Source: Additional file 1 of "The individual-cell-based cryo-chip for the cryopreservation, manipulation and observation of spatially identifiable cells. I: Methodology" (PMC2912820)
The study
The authors build a chip (the i3C) whose glass floor is a honeycomb array of picowells, each sized to hold one untethered cell, so that individual cells can be followed by position through freezing, thawing and medium exchange. The cells used in the study are human pro-monocytic U937 cells.

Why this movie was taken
It accompanies the section on cell retrieval. With the cover slip open, a glass capillary on a micromanipulator is used to address chosen cells in the array. Single greyscale panel that looks like transmitted light; no fluorescent marker or colour. The hexagonally packed round units are picowells (20 µm opening, 20 µm pitch, 8 µm deep by design); some hold cells and many are empty. The dark-edged tapered object is the capillary. Frame interval, total time, and whether these cells had been frozen and thawed are not stated; the cell type is not given for this movie specifically. No scale bar or clock is known.

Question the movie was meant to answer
What happens to individual cells in the picowells, near the capillary and elsewhere, as the capillary is moved and used?

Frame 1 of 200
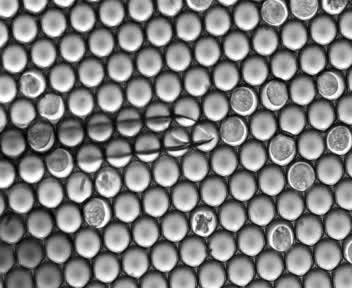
These are single, unattached cells, each held in its own picowell by gravity and the well walls. If they are U937 cells, as in the rest of the study, they come from a pro-monocytic line that normally grows in suspension. With little adhesion to the glass, they keep the rounded shape set by cortical actomyosin tension and membrane, and gentle fluid drag should be enough to lift one out. The experiment asks whether a capillary can address one chosen cell while its neighbours, sheltered in 8 µm deep wells, keep their places and therefore their identities.

At the start, most wells are empty and smooth, while roughly twenty hold a single grainy, round body that nearly fills the well, often leaving a bright crescent where cell and wall do not meet. Their smooth outlines suggest intact membranes, but transmitted light alone cannot establish viability. One well below the capillary holds a dark, irregular clump instead, probably a damaged or dying cell or debris.

The capillary's tip lies over apparently empty wells, just short of an occupied one. That nearest cell is still seated and round, with no visible deformation, and is a plausible first target. Cells beneath the shaft look darker because the glass shades them. No response can be judged yet.

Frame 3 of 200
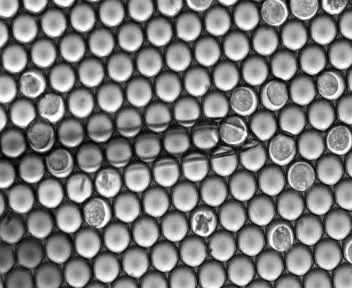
The targeted cell now lies under the capillary mouth and has not yet left its well. The capillary stayed still at first, then advanced by about one well between consecutive frames, so that its oblique opening crosses the nearest occupied well. The bright line over that cell is the glass edge refracting light, not a fold or tear in the membrane; the grainy body and its rim are still in place, although the overlying glass hides small changes in shape.

That the cell stays put suggests that the tip is passing above the well mouth, and that any flow through it is still too weak to lift a cell resting below the rim. Contact or suction cannot be judged directly here. The adjacent occupied wells and the more distant ones keep their cells in the same positions, so the fluid displaced by this quick move did not dislodge them, as expected if the walls shelter them from drag.

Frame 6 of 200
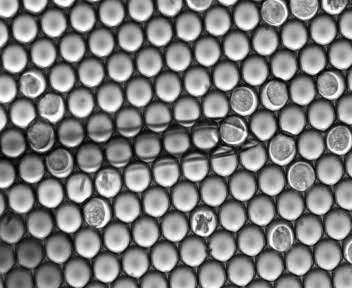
The targeted cell stays seated in its well with the capillary mouth parked over it, and nothing in the array visibly changes over this interval. Its grainy body, its outline and the bright rim along the well wall all hold, so it is neither being drawn toward the opening nor visibly deformed. Either no suction is being applied yet, or the drag on the cell is still too small to overcome its weight and any weak adhesion to the glass; the frames cannot separate these.

The neighbouring cells and those under the shaft also keep their places and shapes, which argues against a steady, strong flow across the well mouths. With the capillary motionless, this pause serves mainly as a baseline: any later shift of this cell without capillary movement would point to flow through the tip.

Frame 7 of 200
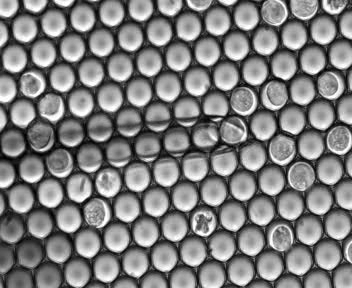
The targeted cell stays seated while the capillary is nudged sideways by a fraction of a well, probably to centre its mouth over the cell. The shaft's edges cross slightly different parts of the empty wells beside it, and the tip's lower edge no longer overlaps the empty well next to the target. The cell's grainy body still fills the same space. The small change in its bright rim is best explained by the shifted glass refracting light differently, so it is not evidence of deformation.

The cell does not follow the glass, which argues against firm attachment to the tip and fits the tip sliding above the well mouth. It also suggests that any shear from this small movement is too weak to unseat a cell sheltered by its well walls. Neighbouring cells hold their positions and outlines too. Nothing yet indicates suction, so this looks like aiming rather than retrieval.

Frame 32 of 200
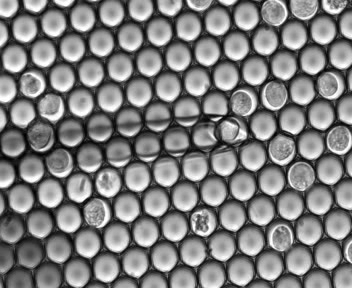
Suction has probably begun: cells around the mouth are being drawn toward it while the capillary stays still, the cue the earlier pause was set up to reveal. The adjacent cell responds first, from about frame 16, and slides roughly 2 µm toward the mouth (taking the well pitch as 20 µm), leaving a crescent behind it but staying within its walls. The targeted cell then shifts inward, opening a clear gap on the far side of its well. By the end it has a dark-edged front at the mouth, so entry may already be starting, although the curved glass distorts its outline and real shrinkage cannot be inferred.

The flow reaches beyond these two cells. The next occupied well outward and another nearby cell shift by about a micron or less, and the irregular clump, about three wells from the mouth, folds one of its lobes inward as the neighbour moves. Other seated cells and the empty wells do not shift, which argues against drift or refocusing. Loosely held bodies therefore probably feel a weak flow several wells away, while the walls keep them from leaving.

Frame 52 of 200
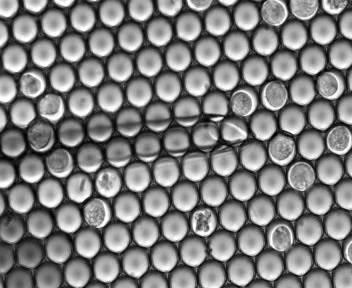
The targeted cell has been drawn into the capillary, squeezing through its mouth on the way. While the glass stays still, a rounded, grainy lobe grows inside the opening as the part left over the well narrows. By frame 39 both are gone, leaving a smooth, empty well crossed only by the bright glass edge. The paired lobe and remainder suggest one cell deforming through an opening narrower than itself, so the slow entry and sudden exit probably mean that its widest part finally cleared the constriction. Because the capillary does not move, flow rather than pushing is the likely cause. Its travel farther up the shaft is not seen.

No residue is visible in the well, which fits a weakly attached cell lifted whole, though its integrity cannot be judged. The neighbouring cell keeps its shifted position, as expected if some suction continues under the still tip. The irregular clump changes abruptly in the same frame that the cell disappears, partly returning toward its earlier shape. That timing suggests that it responds to the flow, which probably changed as the mouth cleared.

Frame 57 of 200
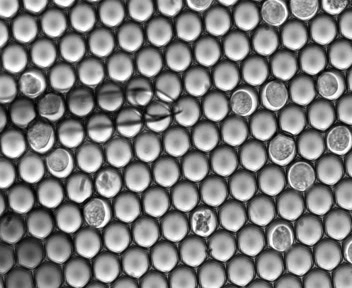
The retrieved cell's well stays empty, and its neighbours relax slightly but keep their wells as the capillary backs away. The tip first shifts a little, then withdraws in two quick steps with a pause between them, uncovering a smooth well with no cell body or visible fragments. This confirms that the cell left its seat and was not merely hidden by the glass. No cell appears in or around the tip, so retention inside the capillary remains likely but unseen.

The cell beside the vacated well slips back by roughly half a micron as the tip leaves, a small part of its earlier shift, and keeps most of its offset and crescent. Some suction was therefore probably still acting until the withdrawal. What remains of the offset may be held by gravity, the well walls or weak adhesion. The cells near the shaft only change shading as the glass crosses them.

The irregular clump also returns a little further toward its original shape as the tip recedes. This supports flow at the capillary as the cause of its earlier folding, rather than motility alone.

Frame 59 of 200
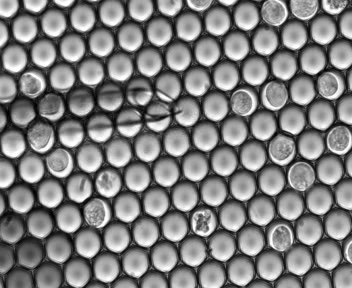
The array is at rest: with the capillary parked one empty well short of the vacated well, no cell visibly moves or changes shape. The vacated well stays clear, so the retrieved cell has not been released back into view. If it is inside the capillary, it remains hidden or has travelled beyond the visible shaft.

The cell beside the vacated well keeps its offset and bright crescent, as do the occupied wells farther away. This fits cells resting in their wells without appreciable flow, although weak suction or outflow would be hard to detect from here, since the wells nearest the mouth are empty. The irregular clump shows no clear rearrangement over this short interval, as expected if flow is what deforms it and flow is now weak or absent.

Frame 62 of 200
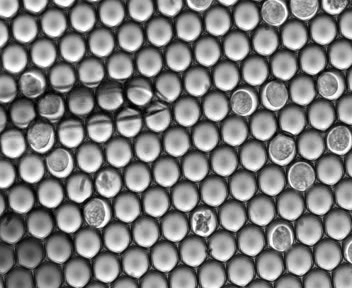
The seated cells do not visibly respond as the capillary makes a short approach and retreat. The tip jumps forward to the edge of the empty well that lies between it and the cell beside the vacated well, holds there briefly, then pulls back in one quick step. That cell, the nearest possible responder, keeps its offset and crescent throughout. Any flow at the mouth is therefore probably weak or off, since the earlier retrieval had shifted this same cell from about one well away. It also suggests that the fluid displaced by moving glass is not enough to shift a cell sheltered by its well walls.

The vacated well remains clear and no cell appears at the mouth, so nothing has visibly been released. Cells beside and beneath the shaft change only in shading as its refracting edges move, while distant cells keep their positions. The irregular clump shows no clear rearrangement. This looks like repositioning, though its purpose cannot yet be told.

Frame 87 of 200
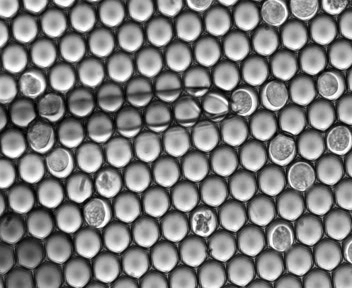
The cell beside the vacated well has become the probable second target, but it has not yet begun to leave its seat. The capillary first makes small adjustments over empty wells, then advances in larger steps until its opening spans the empty well next to this cell and its pointed end overlaps the cell's near edge. The vacated well, one row over, stays uncovered. The tip then holds almost still. The grainy cell body keeps its far-side crescent. The brighter, broken edge on the tip side is best read as refraction through the glass, not as membrane damage or blebbing.

The cell is neither pushed away nor drawn farther in, so the tip is probably above the well rim and any suction is too weak to lift it. Before the advance it and the irregular clump had crept slightly further back toward their earlier states, which also fits little or no flow. The earlier retrieval began with a seated cell under a still tip, so this may be the waiting phase before suction. The next occupied well and those under the shaft keep their cells, and the vacated well shows no returned cell.

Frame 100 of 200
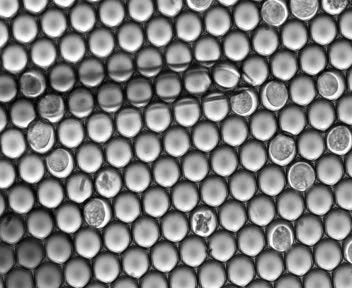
The cell beside the vacated well stays in place, so the expected second retrieval does not happen in this interval. The tip makes a small adjustment, pauses over the cell's near edge, then moves sideways by about one well and settles partly back, leaving its mouth over empty wells in the adjacent row. The cell's offset, grainy body and far-side crescent reappear unchanged once the glass clears it. Any suction was therefore probably off or too weak to overcome its weight and slight adhesion, and the glass neither dragged nor visibly deformed it.

My earlier reading of this cell as the second target now looks less secure; the operator may instead be seeking an empty well, perhaps to deposit the retrieved cell. A faint round texture appears just behind the mouth after the move. It could be material inside the capillary, but refraction through the glass could produce it too, so it does not show that the cell is there. The vacated well remains empty, and the other cells keep their places.

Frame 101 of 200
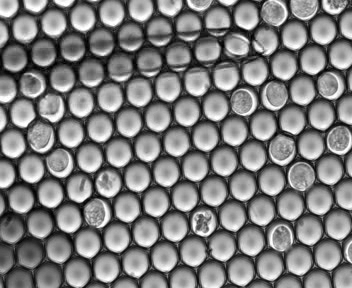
The seated cells do not respond as the capillary jumps about one more row away, from one frame to the next, and its mouth comes to lie over empty wells. The former neighbour of the vacated well and the next occupied well beyond it keep their positions and crescents, now with the glass farther off. Cells previously under the shaft simply look brighter as its shadow leaves. The squarer edge on one of them is more likely changing refraction or image compression than a shape change. Even this quick sweep therefore seems to make too little drag in the wells to lift a cell.

The faint round texture behind the mouth does not clearly travel with the tip, and only a slight mark remains visible in the well it overlay. This weakens the idea that it was the retrieved cell inside the capillary. No cell has visibly been released, and the move still fits a search for an empty well.

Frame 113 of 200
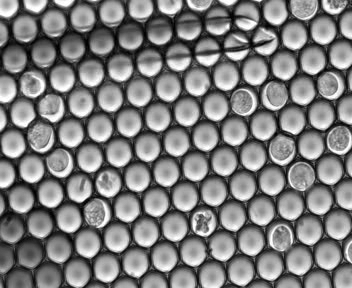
A second cell has been pulled from its well, this time from just beyond the capillary mouth, and almost certainly by suction. The tip shifts about one row so that its opening faces this occupied well. In the same frame the cell is already displaced: a crescent has opened on its far side and a dark-edged front faces the mouth. It is unchanged in the next frame and gone by frame 105, leaving a smooth, empty well. The glass never covers the main part of that well and is nearly still afterward, so flow rather than pushing or hiding explains the loss.

This exit is much faster than the first, probably because suction was already on as the tip arrived, was stronger, or the cell was less firmly seated. Its passage through the mouth is not resolved, and its integrity cannot be judged. The next occupied cell outward shifts by only a fraction of a micron as the target leaves, and cells farther away and the irregular clump do not respond. The force sufficient to lift a cell is therefore confined to the nearest well. My earlier idea that the operator was seeking an empty well now looks wrong; the moves were probably an approach to this cell.

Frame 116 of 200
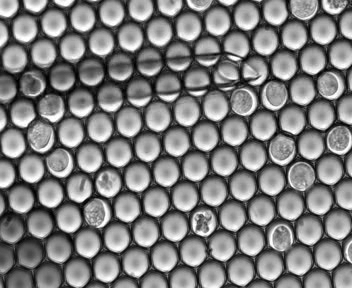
The remaining cells stay seated as the capillary leaves the second vacated area and returns toward the first cell's former neighbour and the occupied well next to it. It moves in two quick steps with a brief hold between them, ending over empty wells with its lower edge just reaching the neighbour's rim. Both cells keep their grainy bodies, crescents and positions, so suction is probably off or reduced: the flow that removed the second cell acted from just beyond the mouth, a similar range. Weaker coupling to these cells, from the tip's height or the direction it faces, could also explain their stillness.

A smooth oval now shows behind the mouth at both stops. It lacks the graininess of the seated cells and is more likely the bevelled opening or a well refracted through glass than a captured cell, so the fate of the two retrieved cells remains unseen. The cells near the shaft darken only because its shadow reaches them, and the clump shows no clear change.

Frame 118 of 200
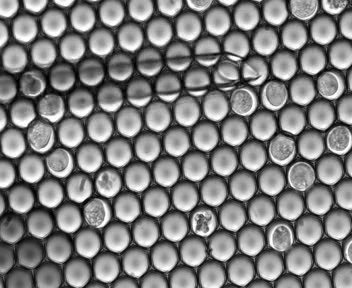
The seated cells stay at rest while the capillary holds still, and nothing in the array visibly changes over this short interval. The first cell's former neighbour, now closest to the tip, keeps its grainy body and far-side crescent, and so does the cell in the next occupied well. With the glass motionless, movement of either cell would have pointed to flow, so any suction is probably off or too weak at their wells to overcome weight and slight adhesion. The first retrieval also began with a long wait, however, so a slow build-up of drag cannot be excluded from so few frames.

The smooth oval behind the mouth neither moves nor changes shape, which fits the bevelled opening or a refracted well but would also fit a stationary object inside. The two retrieved cells remain unaccounted for, and both vacated wells stay empty.

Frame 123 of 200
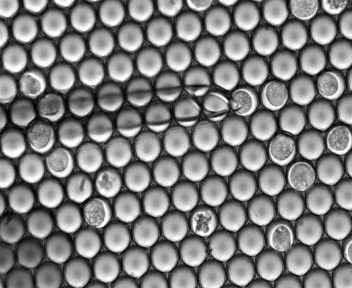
The first cell's former neighbour is again the likely target, but it stays seated as the capillary lines up with its row. The tip makes one quick sideways step that lays its point across this cell, pauses, then shifts sideways again and slightly back, and holds nearly still with its point at the cell's near edge. The cell keeps its grainy body and far-side crescent throughout, so the glass neither drags it nor leaves a visible lasting deformation. A small bright notch where the tip meets the cell is probably refraction, though slight indentation cannot be excluded.

The second cell was lost from just beyond the mouth in a similar arrangement, so this one's stillness suggests that suction is off or still below the level needed to lift it.

The oval behind the mouth breaks up after the first step and reappears over another well, favouring a refracted well or bevel over a captured cell. Other cells change only in shading.

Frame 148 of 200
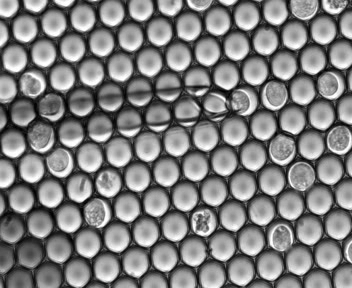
Suction has probably resumed: the first cell's former neighbour is creeping toward the capillary while the glass stays still. It holds its place at first, then its grainy body shifts gradually toward the tip, and by the end the crescent on its far side is clearly wider. Most of it is still within its well. This repeats the slow opening phase of the first retrieval, and unlike the second cell's abrupt exit it suggests gentle flow, a tight fit at the mouth or some weak adhesion.

The bright notch at the tip gives way to dark curved edges without any movement of the glass, so it was not refraction from a fixed tip alone. The cell's near edge is moving under or against the glass and probably starting to enter the mouth.

The next occupied cell outward shifts only very slightly. The irregular clump, about four wells from the mouth, begins to fold again as this cell starts to move, in the same way as during the first retrieval. That repeated timing favours a weak, far-reaching flow as its cause, although how the flow deforms it is unclear.

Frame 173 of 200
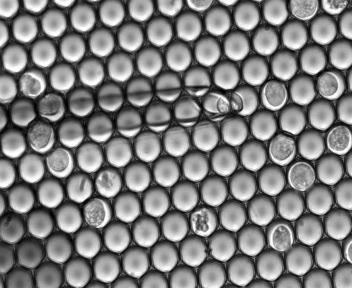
The first cell's former neighbour is now being drawn into the capillary and appears to squeeze through its mouth. While the glass stays still, a small rounded front grows slowly at the tip, then advances faster and becomes a grainy lobe inside the opening. The part left in the well shrinks to a narrow, dark-edged cap, and the far side of the well clears.

The reciprocal change suggests one cell passing through a constriction, as the first cell did, but over more frames. Its grainy lobe argues against a clear, cytoplasm-poor bleb, although curved glass could exaggerate the split by refraction. In other micropipette work, leukocytes flow in like viscous drops once suction overcomes their cortical tension [PMC10225623]; that viscous resistance probably explains the slow entry here. No rupture or spilled contents is visible, but membrane integrity cannot be confirmed.

The next occupied cell keeps its well but slides about half a micron toward the tip, and a thin bright rim appears on its far side. The distant clump folds further over the same frames. The pull is therefore strong only at the mouth, with a weaker flow reaching farther.

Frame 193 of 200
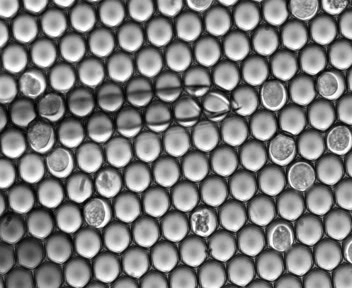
The third cell has completed its passage into the capillary: the lobe inside the mouth and the cap left in the well both vanish within about three frames, while the glass stays still. After such slow entry, this sudden finish probably means the widest part of the cell cleared the constriction. Its travel up the shaft is not seen. The vacated well is smooth apart from the glass tip crossing it, with no visible fragments, so the cell probably left whole, though later damage would not show here.

The next occupied cell, one well farther out, responds at once. In the frame the third cell disappears it jumps toward the capillary, and within a few frames it has moved nearly 1.5 µm in all, so its crescent shrinks on the near side and widens on the far side. Because the tip is still, the likeliest reason is that the cell had been plugging the mouth and its passage let the flow surge.

The displaced cell then holds that position without leaving its well, and the clump stays folded. Some suction therefore probably continues, but too weakly at that distance to lift a seated cell over its rim.

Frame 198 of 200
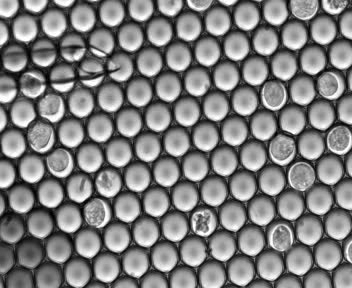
The remaining cells keep their wells as the capillary retreats, so the third retrieval ends as a local removal. The glass shifts sideways by about half a well, pauses, pulls back several wells in one quick step, pauses again, then moves farther back and sideways. This fully uncovers the third cell's well, which is smooth, with no cell body or obvious fragments, confirming that the cell left rather than being hidden under the tip. The first cell's well is also still empty.

The next occupied cell outward slips back by a little over half a micron when the tip pulls away, and the irregular clump partly unfolds at the same time. Both had been held displaced until then, so suction was probably acting until the withdrawal, and its removal lets them relax. Neither returns fully. Cells crossed by the shaft change only in shading. Even this fast withdrawal makes too little drag inside the wells to unseat untethered cells.

No cell is released or seen in the shaft, so the three cells' retention and viability remain unproven. The oval at the mouth changes with the well beneath it, again favouring refraction.

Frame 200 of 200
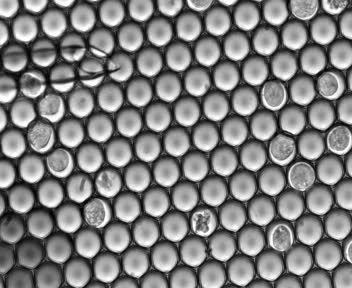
The array ends at rest: with the capillary parked over empty wells, no remaining cell visibly moves or changes shape. The seated cells, including those beside and under the shaft, keep their positions, grainy bodies and crescents. This fits cells held by gravity and the well walls without appreciable flow, although three frames could not reveal a slow drift. The irregular clump shows no rearrangement beyond frame-to-frame flicker.

The three vacated wells stay empty and no cell emerges at the mouth, so the retrieved cells have not been returned to view. Across the movie, suction removed three chosen cells while the other visible cells kept their wells, and so their identities. Whether the removed cells are intact and alive, and whether they are still in the capillary, this movie cannot show.

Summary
The chip holds single, untethered cells (probably U937) in picowells by gravity and well walls, so a cell leaves only when local drag exceeds its weight and any weak adhesion. Flow is inferred from cell movement. Times are frame numbers, since the interval is unstated; distances take the well pitch as 20 µm.

Over frames 1–7 the capillary approached the first cell, which stayed seated. From about frame 16 its neighbour slid toward the still tip, then the target followed, squeezed into the mouth as a lobe over frames 35–38, and was gone at frame 39. After repositioning (frames 53–103), a second cell was already displaced toward the mouth at frame 103 and gone at frame 105. The capillary then returned to the first cell's neighbour (frames 114–123), which crept inward, entered as a growing lobe and vanished at frame 176. The next cell outward jumped toward the tip in that same frame. The capillary withdrew over frames 194–198, and the other cells were at rest at frame 200.

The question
Partly answered. Selected cells at the mouth leave their wells, almost certainly by suction: the first across frames 16–39, the second across 103–105 and the third across 126–176. Frames 57, 116 and 198 show the three wells uncovered and empty. Capillary movement alone dislodges no visible cell. Elsewhere, other cells kept their wells, but a few shifted within them by about 2 µm or less, and an irregular clump three to four wells away folded during the two slow retrievals and partly or largely relaxed afterward. So flow reaches several wells, but lifts only the nearest cell. Suction was never observed independently, travel up the shaft was not seen, and no release appears. Retention, viability and any effect of freezing remain unknown.

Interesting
1. The first and third cells entered slowly as lobes and then vanished within a frame, whereas the second left within a few frames of the tip's arrival. When the third cleared, the next cell jumped toward the tip, as if a plug had been released. The timing is clear; whether cell mechanics, adhesion, suction or tip position sets it is not. Test: apply calibrated pressure at fixed geometry, with and without actin or myosin inhibitors.

2. Displaced cells relaxed only partly when the tip withdrew: the first cell's neighbour slipped back by roughly half a micron of more than 2 µm at frames 53–58 and then crept further, and the next cell outward slipped back at frame 196. Weak elastic attachment, cell shape recovery or settling could do this. Moderately sure. Test: apply brief, reversible flow over passivated and protein-coated wells while tracking recoil.

3. The irregular clump folded over frames 19–38 and 127–175, changed abruptly as the first cell left, and relaxed toward its original shape between and after. It probably reports weak flow, perhaps as a loosely held, damaged or dying cell; an active response is not excluded. I am fairly sure of the timing, not of the mechanism. Test: repeat with pulsed suction of known strength, with flow-tracer beads, annexin V and a membrane-impermeant dye.

